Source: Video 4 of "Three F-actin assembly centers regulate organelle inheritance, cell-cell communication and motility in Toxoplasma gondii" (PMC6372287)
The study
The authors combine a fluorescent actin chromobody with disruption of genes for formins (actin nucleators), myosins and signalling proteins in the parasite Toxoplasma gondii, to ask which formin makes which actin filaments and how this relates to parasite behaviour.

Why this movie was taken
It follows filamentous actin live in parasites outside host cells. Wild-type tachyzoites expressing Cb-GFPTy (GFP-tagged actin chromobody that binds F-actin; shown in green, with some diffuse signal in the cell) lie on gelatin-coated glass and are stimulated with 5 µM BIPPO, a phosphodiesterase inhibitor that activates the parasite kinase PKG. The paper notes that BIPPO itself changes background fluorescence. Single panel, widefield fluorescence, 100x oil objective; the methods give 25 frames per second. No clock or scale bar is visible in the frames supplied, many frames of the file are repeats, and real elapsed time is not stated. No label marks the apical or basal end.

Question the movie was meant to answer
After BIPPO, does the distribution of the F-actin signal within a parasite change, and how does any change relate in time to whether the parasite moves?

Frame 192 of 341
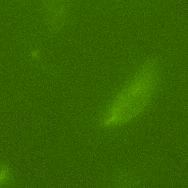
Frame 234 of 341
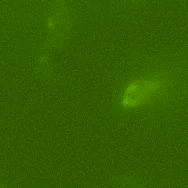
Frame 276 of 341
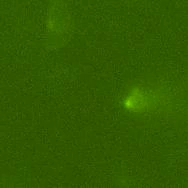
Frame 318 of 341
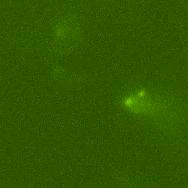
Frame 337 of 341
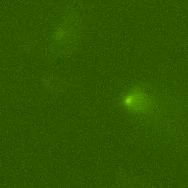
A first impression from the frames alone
The F-actin-rich rear is held nearly in place while the body pivots and a neighbour drifts. Seen: the tip focus moves only a few percent of a body length from about frame 260 to 337. The blurred front swings through tens of degrees, then shortens into a halo. Over the same frames the spot in the blurred neighbour shifts several times farther. The still rear is therefore not just a still field. Established: activated tachyzoites can stand on the posterior end and twirl. Inference: the posterior filaments may sit at the adhesive contact holding the cell, either as its cause or because rearward-carried adhesin complexes gather there. Failure to release that contact could be why gliding stalled.

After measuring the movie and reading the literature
Parasite pivots on its still rear end
In one drug-stimulated Toxoplasma parasite, the actin-rich rear tip stays almost fixed after a short burst of movement while the body lifts and swings round, a known posture that does not show that actin does the holding or that gliding failed.

Toxoplasma glides by moving surface adhesins rearward with actin and myosin. The first reader saw an activated parasite whose actin-rich rear seems held while its body pivots, and proposed that basal filaments sit at an adhesive contact that failed to release.

The tests that would decide this cannot be run here: contact imaging under the focus, flow controls, and hold times in mutants. Adhesion is therefore inferred and cause is untested.

The motion is real in the one in-focus parasite (1 of 1). Over frames 258-336 the tip shifts 1.6 px net, 1.4 px rms, about 2% of its length, while the body turns 22 degrees (45 from frame 234) and a neighbour's spot shifts 15.9 px, uncorrelated with the tip. In separate windows the neighbour's lead is smaller: 7.1 against 4.4 px, 8.3 against 1.3, 10.6 against 4.3. The neighbour is alive and out of focus, so it is a weak control. There are 57 distinct images.

The rear had just travelled 68 px. So this is a glide, then a pause on the rear. Video 7 shows the same pose in one unmarked parasite: a rear foot stays within about 3.5 px for about 3.5 s while the body flips, then lets go. Our clip ends about 5 s into its hold, so "stalled" is not shown. Videos 3, 5 and 6 do not show the pivot.

Nor is it shown that actin holds the rear. The tip is nearly in place from frame 210, before the focus sharpens at about 270. The reverse order, holding then gathering, is also weak: a more concentrated focus at frames 138-156 came before the largest movement, and the late brightening coincides with tipping and refocusing. Contrast is lower when the rear moves (Spearman -0.53), which would favour a holding role, but blur gives the same sign. A bright dot in Video 3 travels 29 px.

Adhesin traffic is not needed for the focus: basal accumulation stays above 90% without TFP1-dependent secretion or GAC.

Figure 6D shows this final pose without describing a pivot; twirling is scored elsewhere. The paper reports no detectable F-actin at the contact with glass; if this still tip is a contact, that sits awkwardly, but contact was not imaged. The nearest paper opened, PMC2858701, already has ROM4-depleted parasites stuck by the rear and twirling. PMC3906025 describes posterior tethering and PMC11631758 links posterior actin flow to twirling.

What remains new is small: one wild-type cell with an actin marker at the pivot.

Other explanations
1. Filaments cause the hold (about 10%). For: focus and pivot coincide in 1 cell; focus contrast is lower when the rear moves (Spearman -0.53, frames 84-336), although neighbouring images are not independent and motion blur lowers contrast. Against: tip already nearly in place at frames 210-252 with contrast 20-28 and no rise in core light share; in Video 5 (1 cell) the rear stays within about 2 px before its focus grows, though some basal signal was there; in Video 3 one bright dot moves.
2. Failed release stalled gliding (about 10%). For: ROM4-depleted parasites stay stuck by the rear and twirl. Against: Video 7 hold ended in renewed gliding (1 of 1); this clip ends about 5 s into the hold.
3. Merely settled, or still field (about 8%). For: no fiducial, live neighbour, and tip/neighbour ratio of only 1.6 in frames 210-252. Against: uncorrelated steps and the body turning 38 deg in that same window.
4. Brightening is optical (contributes: about 50%). For: light within 14 px rises too as the body tips up (16,419 to 21,003). Against it being all: the share of that light within 4 px rises from 0.15-0.17 (frames 210-264) to 0.18-0.22 (270-336); sharper focus alone could still do this.

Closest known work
Nearest: PMC2858701 (passages read). ROM4-depleted parasites stay stuck by the posterior end, twirl, and cannot break that attachment. Same: rear-tethered pivot and the failed-release idea, already tested. Differs: mutant, no actin imaging. What is left as new: one wild-type cell in which an actin marker sits at the pivot.
PMC11631758 (passages read): model in which posterior F-actin flow drives twirling during posterior contact. Same: posterior actin linked to the pivot. Differs: torque, not holding.
PMC3906025 (passages read): twirling as tethering by the posterior end; apical lift in helical gliding. Differs: no actin marker.
PMC6372287 (source): basal focus, twirling scores and RICM cycle, reported separately.
PMC5242020 (passages read): attachment background.
PMC10125020 (abstract only): GAC links actin to adhesins.

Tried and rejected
Shared drift: step correlation near zero, but no true fiducial. Repeated frames removed; no clipping, green maximum 217. Outline-based rear position is noisy with defocus, so the focus centroid was used. In-movie comparison before the focus (frames 1-48, contrast 3-7): rear net shift 4.7 px in about 2 s, similar to the tip creep later, so stillness may not need the focus, but defocus makes this weak. Focus-robust light share did not separate optics from real gathering. Rolling inferred from the shoulder spot (bright 240-264, faded 270-288, back 294-318) is only one and a half cycles, so not claimed. Video 7 cells carry no actin marker.

